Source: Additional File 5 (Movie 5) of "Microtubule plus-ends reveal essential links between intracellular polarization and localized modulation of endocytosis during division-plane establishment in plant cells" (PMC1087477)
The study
The authors use live confocal imaging of cultured tobacco BY-2 cells carrying fluorescent markers to study how microtubules behave as a plant cell prepares its division plane and divides. Before mitosis, plant cells form a preprophase band (PPB), a band of microtubules at the cell cortex that marks where the new cell wall will later attach.

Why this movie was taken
It belongs to the description of endoplasmic microtubules, those running through the cytoplasm between nucleus and cortex, and is filmed from PPB maturation onward. One cell stably expresses GFP-AtEB1 (green), which labels the growing plus ends of microtubules. No drug treatment is mentioned. Single panel; real time 12 min, played 100 times faster, so about 4.5 s per frame if evenly spaced. No clock is printed. Scale bar 5 µm.

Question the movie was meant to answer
Where in the cell are growing microtubule ends found, in which directions do they move, and does this change over time?

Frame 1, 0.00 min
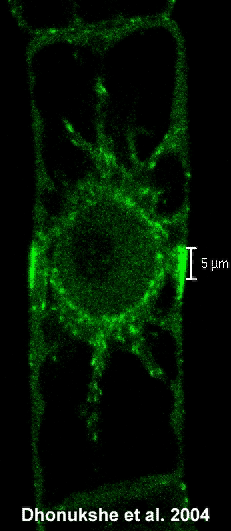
This tobacco BY-2 cell is preparing to divide, with its nucleus suspended mid-cell by cytoplasmic strands that cross the large vacuole. Plant cells lack centrosomes; in other work, their microtubules are nucleated from dispersed sites, including the nuclear surface and existing microtubules. EB1 binds the stabilised cap of a growing plus end and drops off when growth stops, so AtEB1 spots mark where microtubules are polymerising, and their movement gives the direction of growth.

The cell has already built a compact preprophase band: dense AtEB1 signal lines the cortex on both flanks of the nucleus, where this optical section cuts through the ring. Each patch spans roughly 7–8 µm, so the band is narrow and rich in EB1, probably because many overlapping microtubules are growing there. AtEB1 also outlines the nucleus and dots the strands reaching toward the cell ends and side cortex, so endoplasmic microtubules are probably growing there too. The smooth nuclear outline and dimmer interior, with a still darker region that is probably the nucleolus, suggest an intact envelope, hence late G2 or prophase.

A still cannot show direction. The movie will test whether ends grow outward from the nucleus, inward from the cortex or both, and whether the band keeps its growing ends as mitosis approaches.

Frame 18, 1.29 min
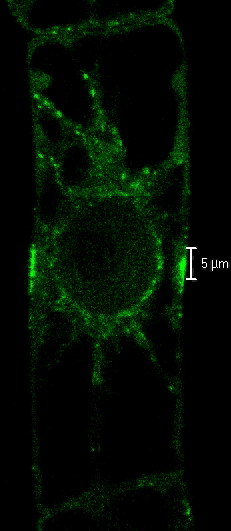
The cell is growing microtubules outward from its nuclear region along cytoplasmic strands, while it remodels those strands. In the axial strand on one side of the nucleus, successive AtEB1 spots step away from the nucleus frame after frame, about 0.8–0.9 µm each time, or roughly 10–12 µm per minute if frames are evenly spaced. Spots in the opposite axial cytoplasm also shift mainly outward, though the spots are crowded there and some inward growth may be hidden. Because AtEB1 marks only growing ends, these paths show plus ends polymerising away from the nucleus. Streaming is unlikely to be the whole cause, since the spots move outward on both sides of the nucleus.

Toward the far end, strands that had ended within the vacuole now run, in this plane, to the side cortex, lined with AtEB1 spots. Strands can shift sideways by actin-based streaming or drift into the optical section, so this need not mean that growing microtubules built the new connections.

The preprophase band persists at both flanks, and the nucleus still excludes strand-like signal, so there is no sign of envelope breakdown. At 1.29 min the nucleus, the band and a neighbouring cell dim together within one frame, while one end wall stays bright; that points to the imaging rather than to loss of growth.

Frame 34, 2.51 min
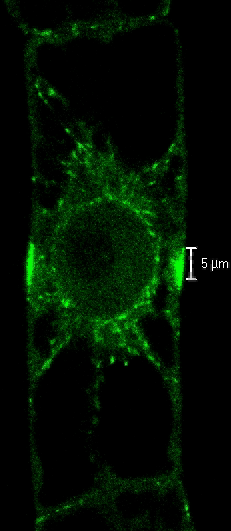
The cell now has growing microtubule ends throughout the cytoplasm around its nucleus, most densely at the two faces toward the cell ends, and most of them are moving outward. AtEB1 resolves there into many short streaks that point away from the nuclear surface. From frame to frame the streaks shift outward toward both end walls, and spots in the oblique strand trace repeated paths from the nuclear side to the side cortex. Microtubules therefore probably start on or near the envelope and grow toward the cortex, although a minority growing inward cannot be excluded in such a crowded region.

The strands keep remodelling: the axial strand toward one end wall shortens, then reaches that wall again, and a new one links the nucleus to the side cortex. Brief AtEB1-lined bridges also form beside the preprophase band, possible routes for ends between nucleus and division site.

The band stays bright, and on one flank it is slightly narrower than at the start, about 6.5 µm instead of 7–8 µm. The nuclear rim remains sharp. The earlier dimming lasts only two frames, so it was a brief imaging dip; the diffuse nuclear signal then settles about a quarter lower, so brightness before and after is not directly comparable.

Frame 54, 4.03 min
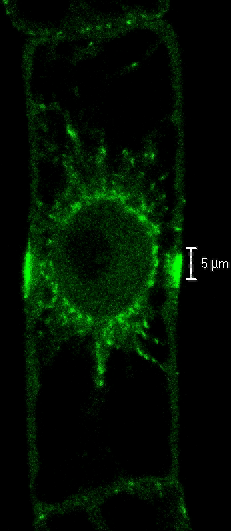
The cell keeps its nucleus at the centre of a radial array of outward-growing microtubules, and growing ends now also stand out along the envelope itself. AtEB1 forms a nearly continuous beaded rim, probably from microtubules starting at or running along the nuclear surface. Growth there may have increased, but the rim's contrast varies with focus, so this is tentative.

The strand along the cell axis fades, reappears studded with AtEB1 out to the far wall, then is left in this plane as a tapering stub about 10 µm long, packed with spots to its tip. Since the strand can vanish and return within about half a minute, streaming or drift through the section explains this more easily than microtubule loss and regrowth. A bridge beside the preprophase band lasts similarly briefly.

The streaks still fan outward, and several spots can be followed over many frames as they move from near the nucleus toward the end walls and the side cortex, so outward growth is now seen directly rather than read from the streaks' orientation. The band stays bright. On one flank it has narrowed to about 5.5 µm, as a maturing band does in other work, while the other patch keeps its width, so a local tilt or focus effect is possible. The nuclear boundary stays sharp, so the cell has not visibly entered prometaphase.

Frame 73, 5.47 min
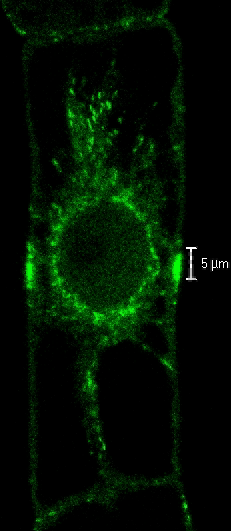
The cell is extending growing microtubule ends far beyond the nucleus, mainly through cytoplasm reaching toward the end walls. On one side, AtEB1 spots in a strand trace paths away from the nucleus, and its outermost spots lie roughly 7 µm farther out after about 45 s, a pace close to that of the ends themselves. Polymerisation from the perinuclear region toward the periphery accounts for this, although the strand also swings from near the side cortex toward the cell axis, so some displacement is movement of the strand.

The broad brush of elongated streaks that replaces this strand, and the axial strand that now reaches the opposite end wall, both appear within about 15 s. The nucleolar region fades and the nuclear outline becomes about 1 µm smaller at the same moment, so a shift in optical section probably reveals strands already there, rather than a burst of nucleation.

AtEB1 still beads the intact nuclear rim. The preprophase band persists on both flanks; its thinner, slightly dimmer patches could reflect the same shift, so they are not evidence of disassembly.

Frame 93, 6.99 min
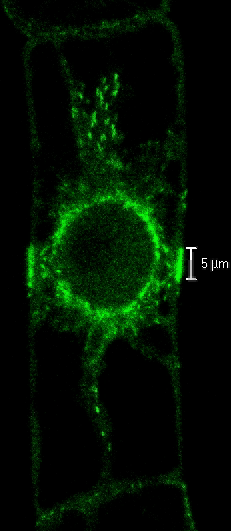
The cell is concentrating growing microtubule ends around its nucleus while it keeps sending ends outward. AtEB1 changes from separate beads to a thicker, more continuous rim, most clearly from 6.2 min onward. The end walls and neighbouring cell do not brighten with it, so more growth at or along the envelope is likelier than before. In other plant cells, perinuclear microtubules build up like this before the prophase spindle forms, but no spindle poles are evident yet.

In the axial brush, spots trace many parallel paths from near the nucleus toward the end wall at roughly 11–12 µm per minute, if frames are evenly spaced, and new ones follow behind. Spots in the opposite strand move toward the other wall at a similar or slightly lower speed. The brush is thus a lasting array fed by repeated outward growth, with few clear inward paths.

AtEB1-lined bridges between nucleus and preprophase band now recur on both flanks. On one flank the rim is repeatedly thin or broken where it faces the band. Microtubules there may run across to the cortex, but these bridges are too short and brief to show a direction.

The band starts to lose growing ends in the same period: from about 6.3 min its patch on one flank dims by nearly a fifth and shortens from about 7 to 6 µm. No microtubule-like streaks invade the nucleus, so the envelope is probably intact.

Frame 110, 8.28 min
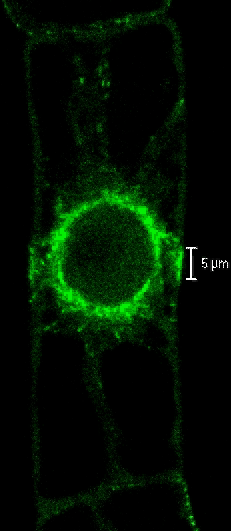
The cell is shifting microtubule growth from its periphery to the nuclear surface. AtEB1 thickens around the nucleus, and by 7.8 min the gap facing the preprophase band has filled in. The band fades gradually on both flanks, then drops sharply at 8.1–8.3 min on one of them, where the patch becomes faint and broken and roughly 3 µm long. The end walls do not fade to match, so real loss of growing ends from the band is likelier than before, though a focus shift could contribute. AtEB1 cannot show whether the band's microtubules themselves have disassembled.

Growth also wanes in the axial strands. The brush reaches farther toward the end wall, then loses its spots nearest the nucleus first, leaving mainly distal ones. The spots can be followed outward throughout, so this is what happens when ends already launched keep growing while few new ones leave the nucleus. The opposite strand persists as faint cytoplasm with almost no spots, so ends are lost without the strand leaving the plane.

Nucleation or free tubulin and EB1 may be concentrating at the envelope as prophase advances. The nucleus stays free of streaks, and no clear poles have formed.

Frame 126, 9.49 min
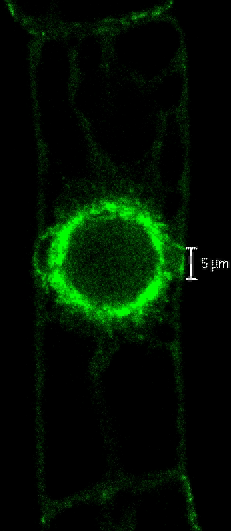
The cell now has most of its visible microtubule growth at the nuclear envelope, while growing ends disappear from the preprophase band. The brighter cortical patch shrinks from about 5 µm at 8.3 min to about 2 µm by 9.2 min; by the end, both flanks show mainly thin AtEB1-lined arcs between cortex and nucleus. The rim stays bright and the end walls fade only a little, late in the interval, which strengthens the case for real loss of growth at the band, though AtEB1 cannot show whether stable microtubules remain.

The axial strands persist as faint cytoplasm but lose their spots: one row thins to one or two by 9.3 min, then none, and the opposite strand gains only a brief cluster near 8.9 min. The last spots in the dwindling row still move steadily toward the wall. New starts become rare before outward growth stops, so the supply of ends from the nuclear region is probably what fails.

The nucleus shortens along the cell axis, its interior going from about 15.5 to just under 14 µm while its width stays near 14 µm. Notches and thin stretches of the rim recur where it faces the band. Free EB1 and tubulin are probably being redirected to perinuclear nucleation. The nucleus still excludes streaks and no focused poles are evident, consistent with prophase.

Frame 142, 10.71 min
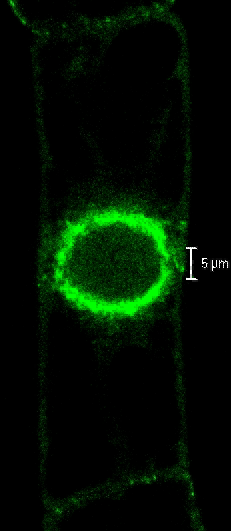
The cell is gathering microtubule growth into two caps on the nuclear faces toward the end walls, the first sign of bipolarity. AtEB1 forms broad arcs there by 10.7 min, about a third brighter than the rim facing the division site, which thins and repeatedly breaks up. In other plant cells, such polar caps form the prophase spindle, perpendicular to the preprophase band; focused poles are not yet visible here.

The nucleus is now clearly flattened along the cell axis: its interior shortens steadily from just under 14 to about 12.4 µm while its width stays near 14–14.5 µm. A focus shift through a sphere would shrink both, so this is probably deformation. The shortening started well before the caps stood out, so cap microtubules pressing on the envelope can at most be part of the cause. Fewer streaks now project from the rim, so more ends may be growing along the surface.

Only scattered spots and short bridges remain at the band's cortex, and the axial strands are faint and nearly spot-free, extending the earlier loss, while AtEB1 spots persist near the end walls. The interior still excludes streaks, so envelope breakdown is not evident.

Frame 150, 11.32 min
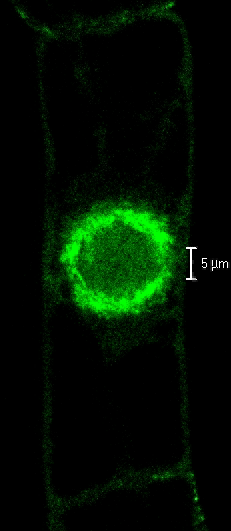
The cell is probably losing the barrier between nucleus and cytoplasm. AtEB1 haze inside the nucleus starts rising at about 10.8 min and doubles by 11.3 min while the end walls do not brighten, as expected if the envelope becomes leaky and lets in soluble EB1, probably with tubulin. The haze rises across the centre as well as near the edge, and the rim does not brighten, so out-of-focus rim signal explains it poorly, though not impossibly. By 11.2–11.3 min the rim's inner edge becomes ragged, and patches and a short streak lie just inside it, perhaps the first microtubules growing inward.

The nuclear interior also narrows across the cell, from roughly 14.5 to 12.7 µm, and shortens only slightly along the axis, so it becomes rounder again. The side faces may be relaxing as their links to the cortex go; shrinkage or a shifting section remains possible.

AtEB1 stays strongest in the broad caps toward the end walls, still without focused poles. The last bridges to the band site nearly vanish by 11.3 min as the rim draws away from the cortex, completing the visible shift of growth to the nucleus.

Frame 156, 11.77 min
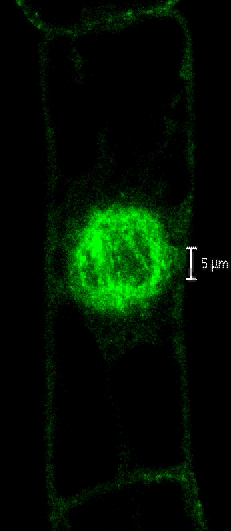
The cell is now building its spindle inside the former nuclear space, so the envelope has very probably broken down and prometaphase has begun. AtEB1 first forms a streak just inside one flank of the rim, from about 11.4 min. From about 11.5 min, short tooth-like streaks project inward from one polar cap, and by 11.8 min longer streaks, many roughly along the cell axis, cross much of the interior. This supports my earlier suspicion of a leaking envelope.

Signal fills the interior from edge to centre, which suggests that growing ends now advance inward from the perinuclear array, the reverse of the earlier outward growth, although single ends are not followed in this dense region. A section grazing the nuclear surface could also show streaks, but the outline would then shrink strongly; here it stays about 16 µm across in both directions and loses only about 1 µm.

Dark gaps between the streaks may be chromosomes, which are unlabelled. Spindle poles remain broad and unfocused, and the band site regains no obvious growth.

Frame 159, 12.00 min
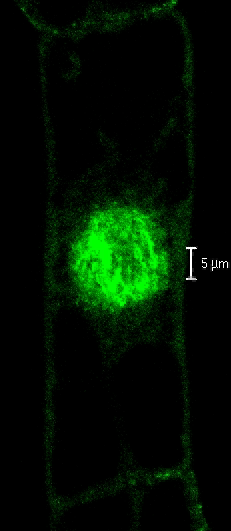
The cell is filling the former nuclear space with growing microtubules and gathering some into thicker bundles, as expected of an assembling prometaphase spindle. On one flank, the brightest AtEB1 streak lengthens from roughly 4 to 6 µm within about 10 s and by 12.0 min merges with a strengthening patch at one polar cap. Finer streaks, mostly near the cell axis, thicken on the other flank, and the dim centre shrinks. The whole figure nearly keeps its width, which argues against a section merely grazing the nuclear surface and strengthens the case for envelope breakdown.

Streaks at the brighter cap begin to lean together, perhaps early pole focusing, but the opposite cap stays broad and diffuse. Bundling could come from crosslinking motors or from new growth along existing microtubules; AtEB1 cannot separate these.

The band site and strands remain nearly free of growing ends. Across the movie, growth has moved from cortex and strands to the nuclear surface, then inside. While the strands were active, ends in them grew mainly outward from the nuclear region; inside the spindle, single directions cannot be read.

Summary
This BY-2 cell moves microtubule growth from its cortex and cytoplasmic strands to its nucleus, then into the former nuclear space. AtEB1 reports growing plus ends only, so stable microtubules are invisible. From 0 to about 6 min, growing ends fill the preprophase band, the nuclear surface and the strands, and in the strands they run mainly outward from the nuclear region. From about 6.2 min, AtEB1 thickens around the envelope, and at nearly the same time the band starts to fade, with a sharper loss at 8.1–8.3 min. The axial strands run out of ends between about 8 and 9.5 min, although faint strand cytoplasm remains. The rim forms caps toward the end walls by 10.7 min, when little growth remains at the band site. Haze rises inside the nucleus from 10.8 min, and streaks cross it by 11.8 min, so envelope breakdown is very likely. By 12.0 min a prometaphase spindle is assembling, with broad poles. Mitotic regulation probably favours perinuclear nucleation while destabilising outer arrays, and freed tubulin may help, but neither was measured.

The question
The movie largely answers this. Growing ends occupy the band, nuclear surface and strands at 0–4 min, concentrate around the nucleus by 8.28 min, form polar caps by 10.71 min and fill the spindle region at 12.00 min. In the strands and in the cytoplasm facing both end walls, ends move mainly away from the nucleus, toward the end walls and side cortex, at roughly 10–12 µm per minute if frames are evenly spaced. This outward direction is clearest at 5.5–8 min and holds for the last few spots up to about 9.4 min: what changes is the number of ends launched, not their direction. A minority of inward ends cannot be excluded, especially in the crowded early frames; another movie of the same study, of endoplasmic microtubules, shows clear paths in both directions. Direction stays unresolved in the short bridges to the band, along the nuclear rim and inside the spindle, where edge-to-centre filling at 11.4–11.8 min suggests inward growth.

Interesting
1. Perinuclear growth rises from about 6.2 min, and the band begins to fade at nearly the same time, about two minutes before its sharp drop. The two may therefore share a trigger or exchange tubulin, and this movie cannot say which leads, because the band is close to the brightest recordable level early on. Other work places the band's disappearance together with envelope breakdown (PMC5443160); here most of its growing ends are gone by about 9.5 min, over a minute before nuclear haze rises. Confidence is moderate: one cell, one plane. Test: image AtEB1, tubulin and a γ-tubulin complex marker together in 3D, and photoactivate tubulin at the band.

2. Nuclear haze rises roughly half a minute before the first patches appear inside the rim, and about a minute before streaks cross the interior. The envelope may leak soluble EB1 and tubulin before it opens to microtubules. Confidence is moderate: the haze rises at the centre too while the rim does not brighten, but out-of-focus light is not excluded. Test: co-image an envelope marker and an inert fluorescent protein normally kept out of the nucleus.

3. The nuclear interior shortens along the cell axis from about 16.5 µm at 7 min to 12.4 µm at 10.7 min at nearly constant width, then narrows across the cell by 11.3 min as its last bridges to the band site vanish. Shortening starts before the caps are distinct, so it may follow the gain of perinuclear microtubules or the loss of axial ones, while bridges hold the sides. Confidence is low; part of the change in the interior could be rim thickening or a shifting section. Test: measure nuclear shape in 3D, cut bridges by laser, or depolymerise microtubules.

